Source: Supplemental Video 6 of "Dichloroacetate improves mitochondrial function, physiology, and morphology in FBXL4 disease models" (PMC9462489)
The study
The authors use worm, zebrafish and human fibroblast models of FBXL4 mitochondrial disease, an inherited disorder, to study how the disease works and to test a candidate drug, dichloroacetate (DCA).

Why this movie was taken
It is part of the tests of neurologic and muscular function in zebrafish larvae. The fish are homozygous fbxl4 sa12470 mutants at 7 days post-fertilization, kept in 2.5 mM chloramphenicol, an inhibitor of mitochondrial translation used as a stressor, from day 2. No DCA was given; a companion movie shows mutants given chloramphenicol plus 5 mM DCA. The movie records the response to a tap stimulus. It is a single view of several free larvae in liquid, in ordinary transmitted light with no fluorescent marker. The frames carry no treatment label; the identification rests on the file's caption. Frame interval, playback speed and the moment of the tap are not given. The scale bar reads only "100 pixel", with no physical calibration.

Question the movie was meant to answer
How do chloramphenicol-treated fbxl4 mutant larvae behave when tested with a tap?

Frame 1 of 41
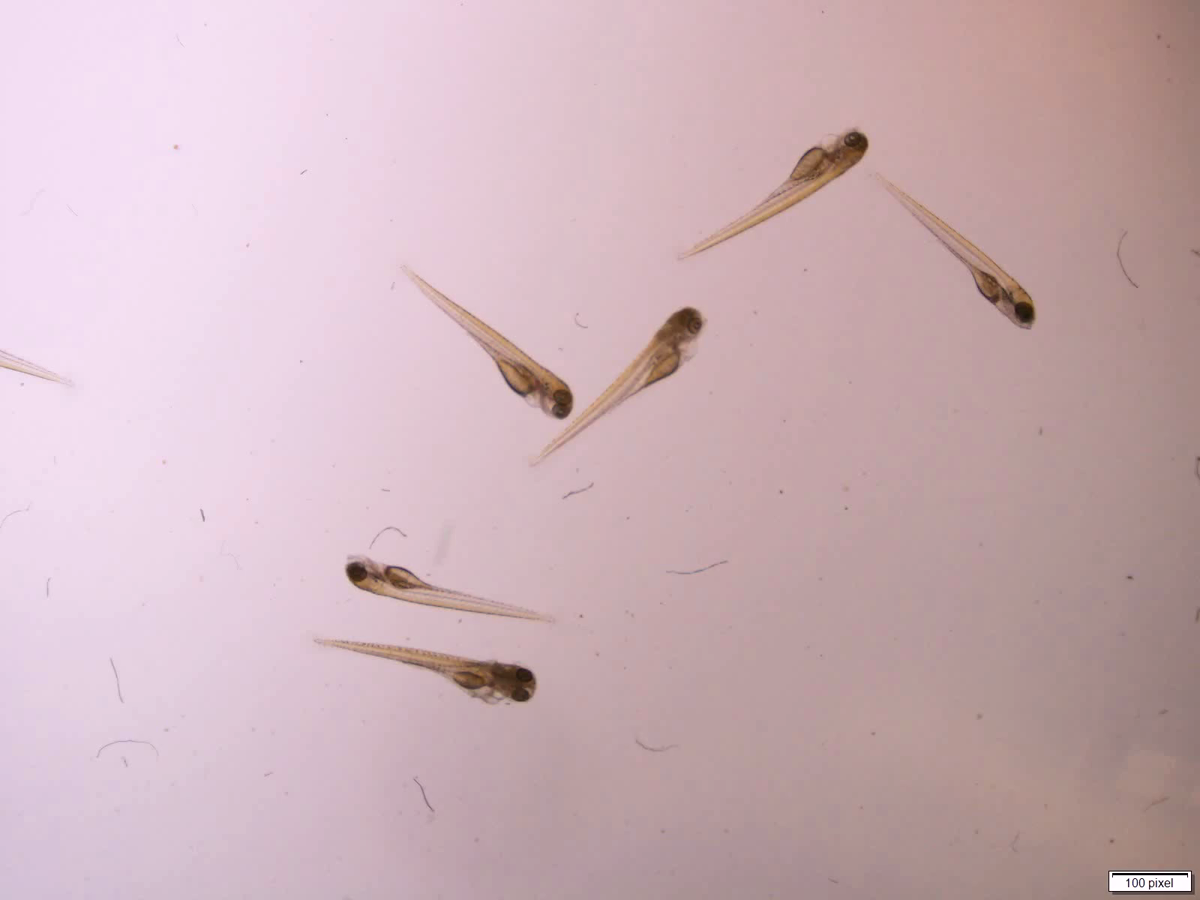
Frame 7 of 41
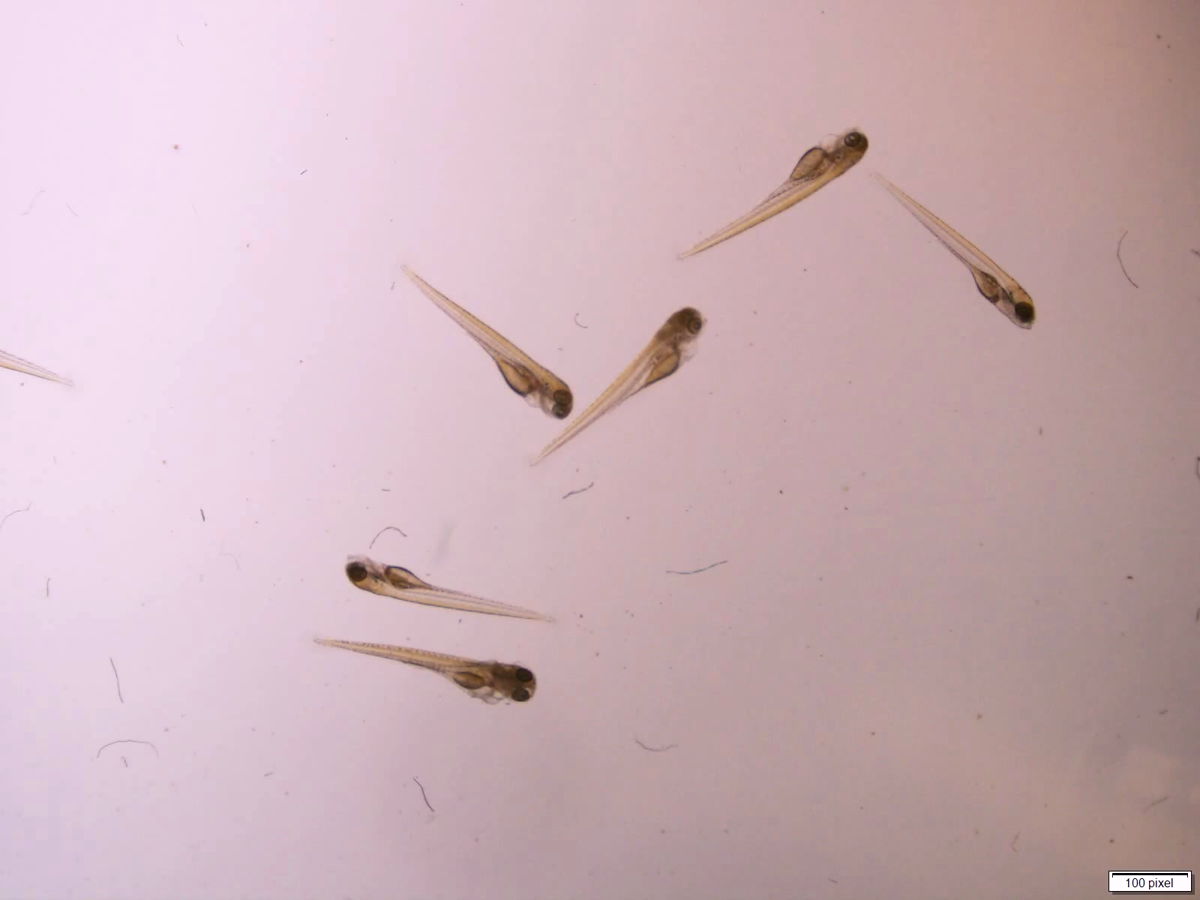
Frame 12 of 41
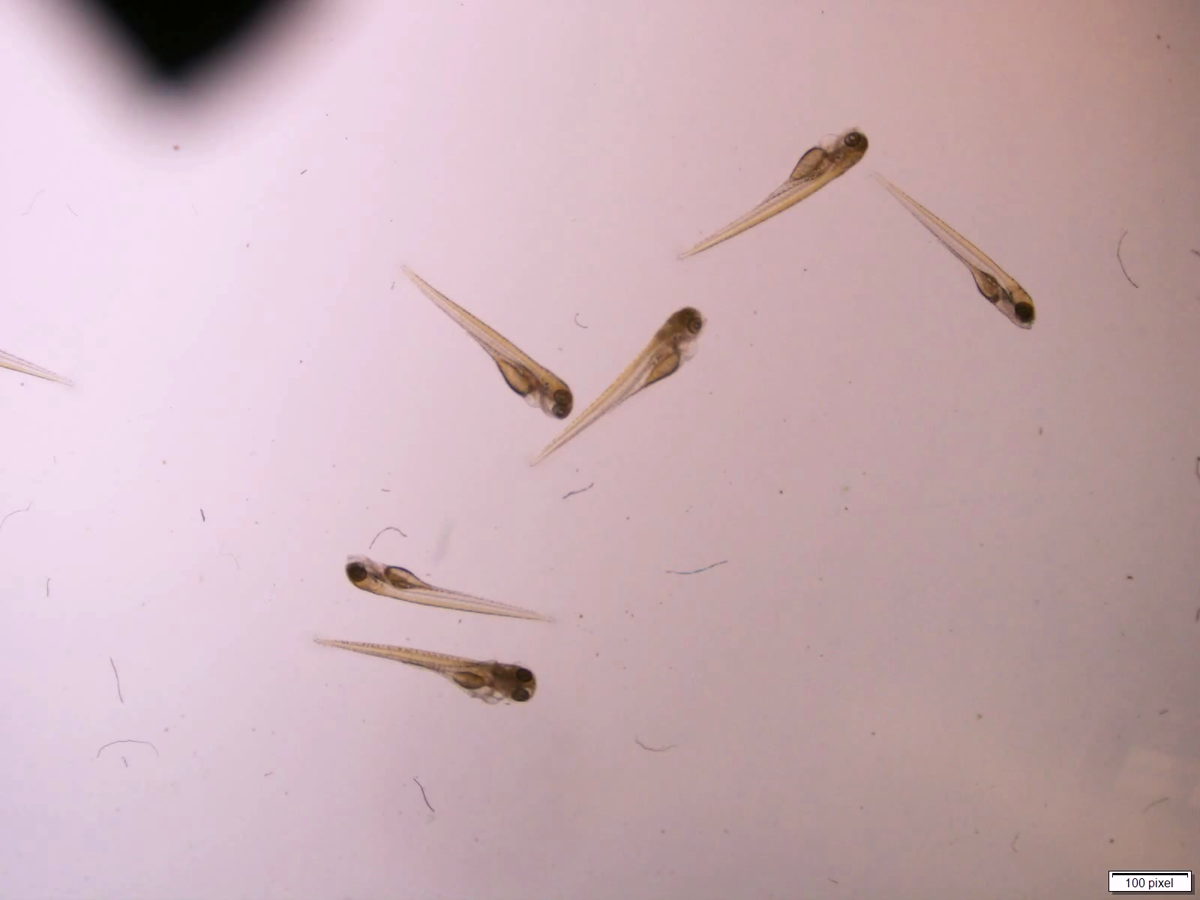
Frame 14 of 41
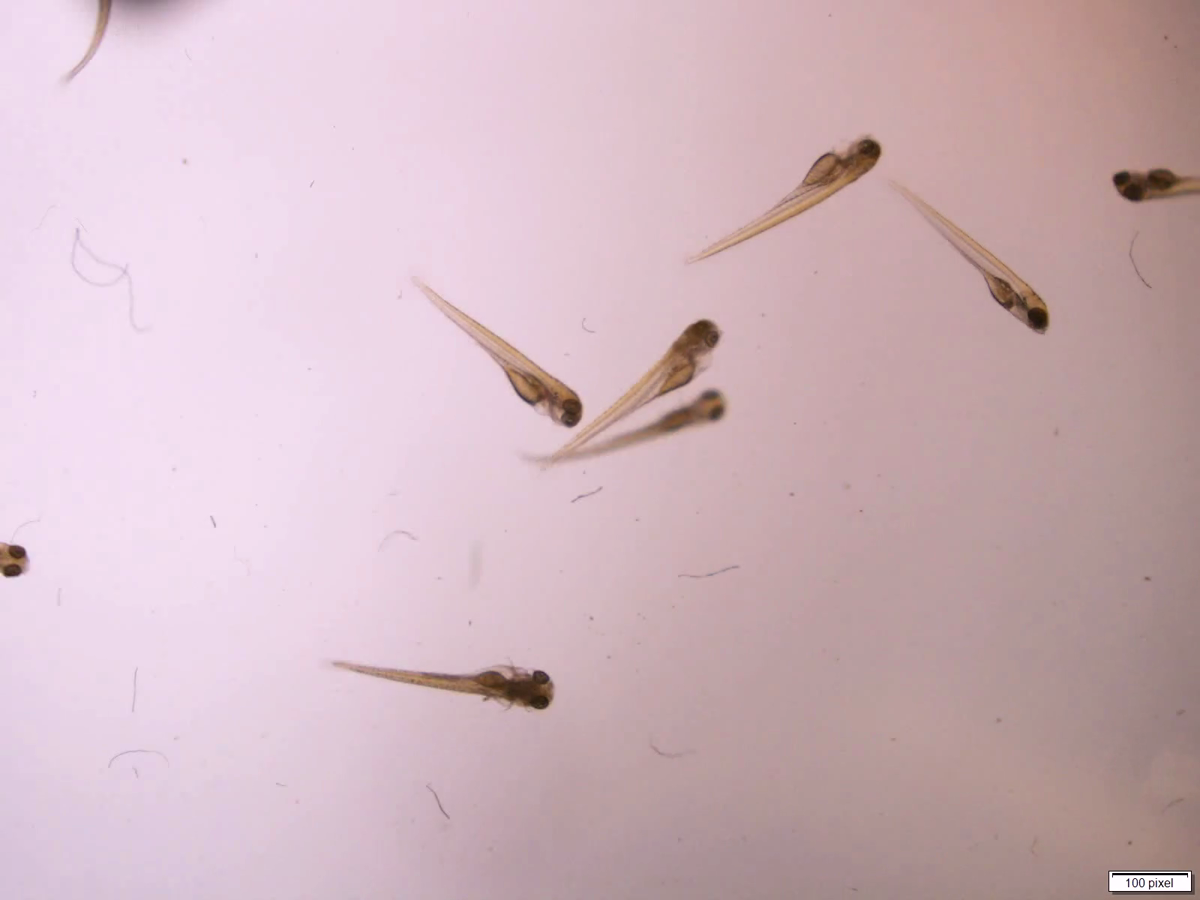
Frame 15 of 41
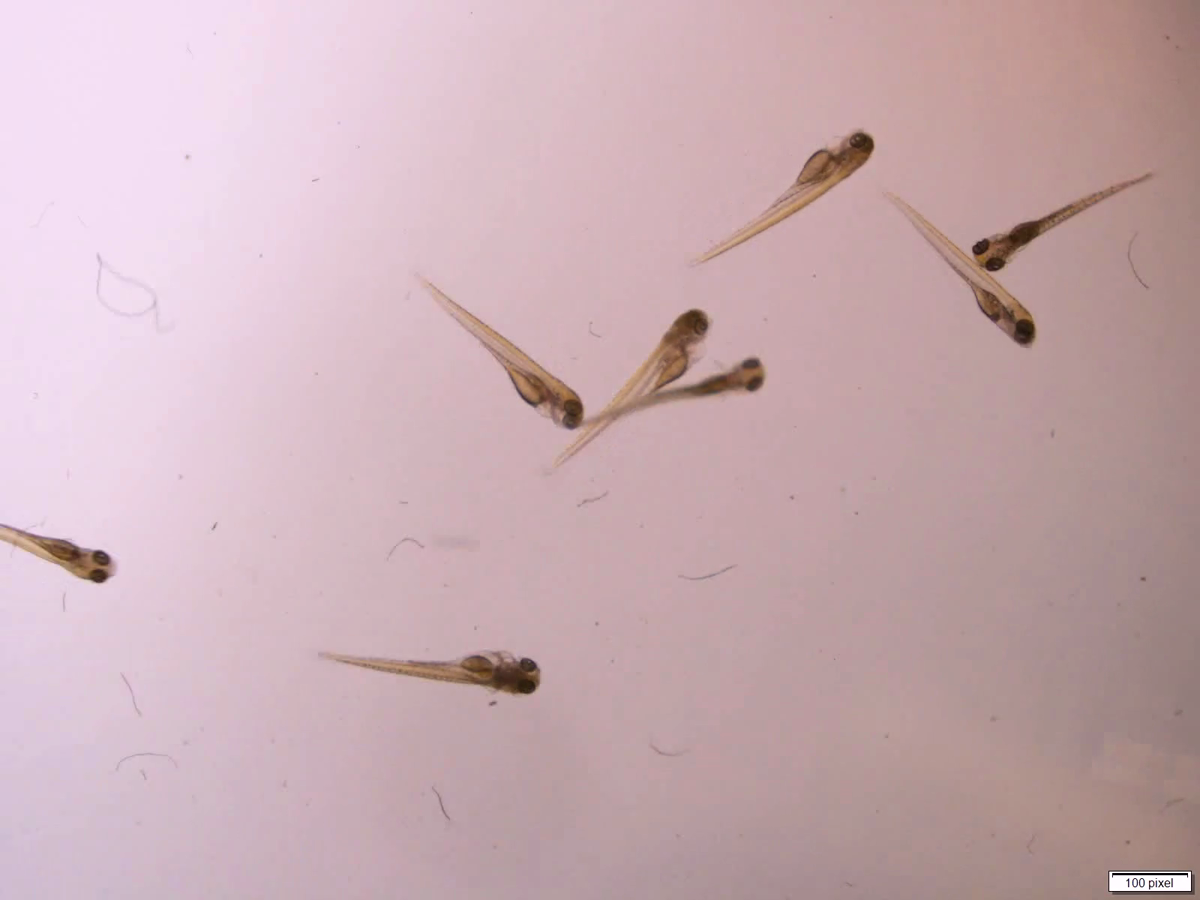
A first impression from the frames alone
Body appearance before the tap may already predict which larvae will respond. Before any tap, the two resting larvae that later leave their places or swim look slimmer, with a dark, crisp eye and a smaller belly mass. The three side-lying larvae that never swim look more uniformly amber-brown, with browner heads and bulkier bellies. The lowest, silent larva also has a dark brown region behind the eyes, whereas swimmers seen dorsal side up (frames 17-20, 34-37) look paler between the eyes. Tissue browning or opacity is a known sign of dying tissue in larvae, so the silence may mark a moribund subgroup rather than a startle-circuit defect. If so, a tap score here would partly measure survival or general health. Roll angle, focus and uneven lighting also alter apparent tint and belly size, so this is a hypothesis from few animals.

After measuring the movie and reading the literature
Some still fish larvae have brown brains
Two of the four stressed mutant fish larvae that never swim after the tap have a brown, opaque brain beforehand, a dying-brain sign that the authors already name, score and link to lost responses; one of the four is ambiguous and one has a clear brain.

Some larvae in this dish look sick before anyone taps it. The first reader noticed that still larvae are browner and bulkier than those that later move, and suspected that silence marks dying animals rather than a faulty startle circuit. The tests that would decide this (heartbeat, a cell-death dye, blind scoring before the tap) cannot be run on 41 untimed frames.

What can be measured bears the observation out in part. Two of the four still larvae, the central one (B) and the lowest one (F), have a solid brown brain from before the tap to the end. Median brain optical density in green is about 0.39 and 0.60, against 0.19-0.31 in resting movers and swimmers. F lies back-up for most of the movie like the swimmers, so viewing angle does not explain it. B is less secure: shifting the sampled patch makes its range overlap one swimmer's. The top larva (C) is ambiguous. The upper-left larva (A) is a counterexample: turned by neighbours at frame 29, it shows a translucent head, 0.29, yet never swims. All four stay straight wherever they could be segmented, bend index 0.6-1.3, while swimmers reach 2.0-3.8. General body browning is not supported, and wider bellies rest on four against two animals at unequal roll (p = 0.13).

The explanation is already in print. B closely matches the paper's pictures of 'gray brain', with brown brain, pale eye with visible lens and swollen heart region. The authors score gray brain, heartbeat, tap and touch, and state that gray-brain larvae could not move or respond to any stimulus and died shortly afterwards. The same group uses the sign in other mitochondrial models. In the companion DCA movie no solid brown brain is visible and 8 of 9 head measurements are low; the ninth, taken against an eye, reads 0.40.

So the idea that a tap score partly measures brain health is the authors' own reading, and here it fits two of four silent larvae. Whether those two were alive, and why they were silent, is untested.

One loose end remains. Larva A does not fit an absolute link, and neither may the published percentages. With DCA, 37.8% were gray-brained, but only 15.6% failed touch and 48.9% failed the tap. If the same 45 fish were scored throughout, at least ten gray-brained larvae answered touch and at least five clear-brained larvae ignored the tap (arithmetic on). Scoring every trait in each larva would settle it. The main observation is ordinary and already explained.

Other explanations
1. Roll, focus, ROI or lighting makes the tint: 0.05 for F (dorsal like the swimmers, about twice as opaque, no range overlap), 0.15 for B, 0.4 for C and for belly width.
2. B/F already dead at the tap: cannot tell, 0.2. The paper gives 84.4% with heartbeat; 71.05%, 26.31% and 31.58% all fit 38 survivors as denominator (my arithmetic), so most tallied gray-brain larvae would have been alive.
3. Startle or muscle failure without brain opacity: 0.5 for A. In DCA fish about 22 of 45 failed the tap but about 17 of 45 were gray.
4. A is an ordinary larva that did not answer this one tap: 0.4.
5. Developmental delay (large yolk, weak eye pigment) accompanies silence: contributor, 0.3; but swim-bladder loss was nearly universal even in responsive chloramphenicol-treated wild types.

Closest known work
PMC9462489 (opened, passages and figures): nearest; same fish, treatment, sign and link between gray brain, lost response and impending death. Left over: a clear-brained silent larva and the mismatch in the percentages. PMC12332506 (opened, passages): same group, later; gray brain taken as evidence of brain death, with loss of tap/touch and then heartbeat, in azide- and rotenone-stressed larvae; also says lower stress can spare these severe changes while impairing swimming, relevant to A. PMC11457866 (not opened; search abstract only): dldh mutant zebrafish, less close.

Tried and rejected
Phase correlation for drift failed on background patches; template matching replaced it, and only the bottom-debris template tracked reliably. First head crops were mis-centred, redone in a check. E's first head value (0.13) straddled the edge and is replaced by a check. Fisher tests using 5 responders are not used, because the number of distinct responders is uncertain and groups were set after looking; one that called C opaque gave p = 0.048 and is rejected for that reason. Heartbeat was not attempted.

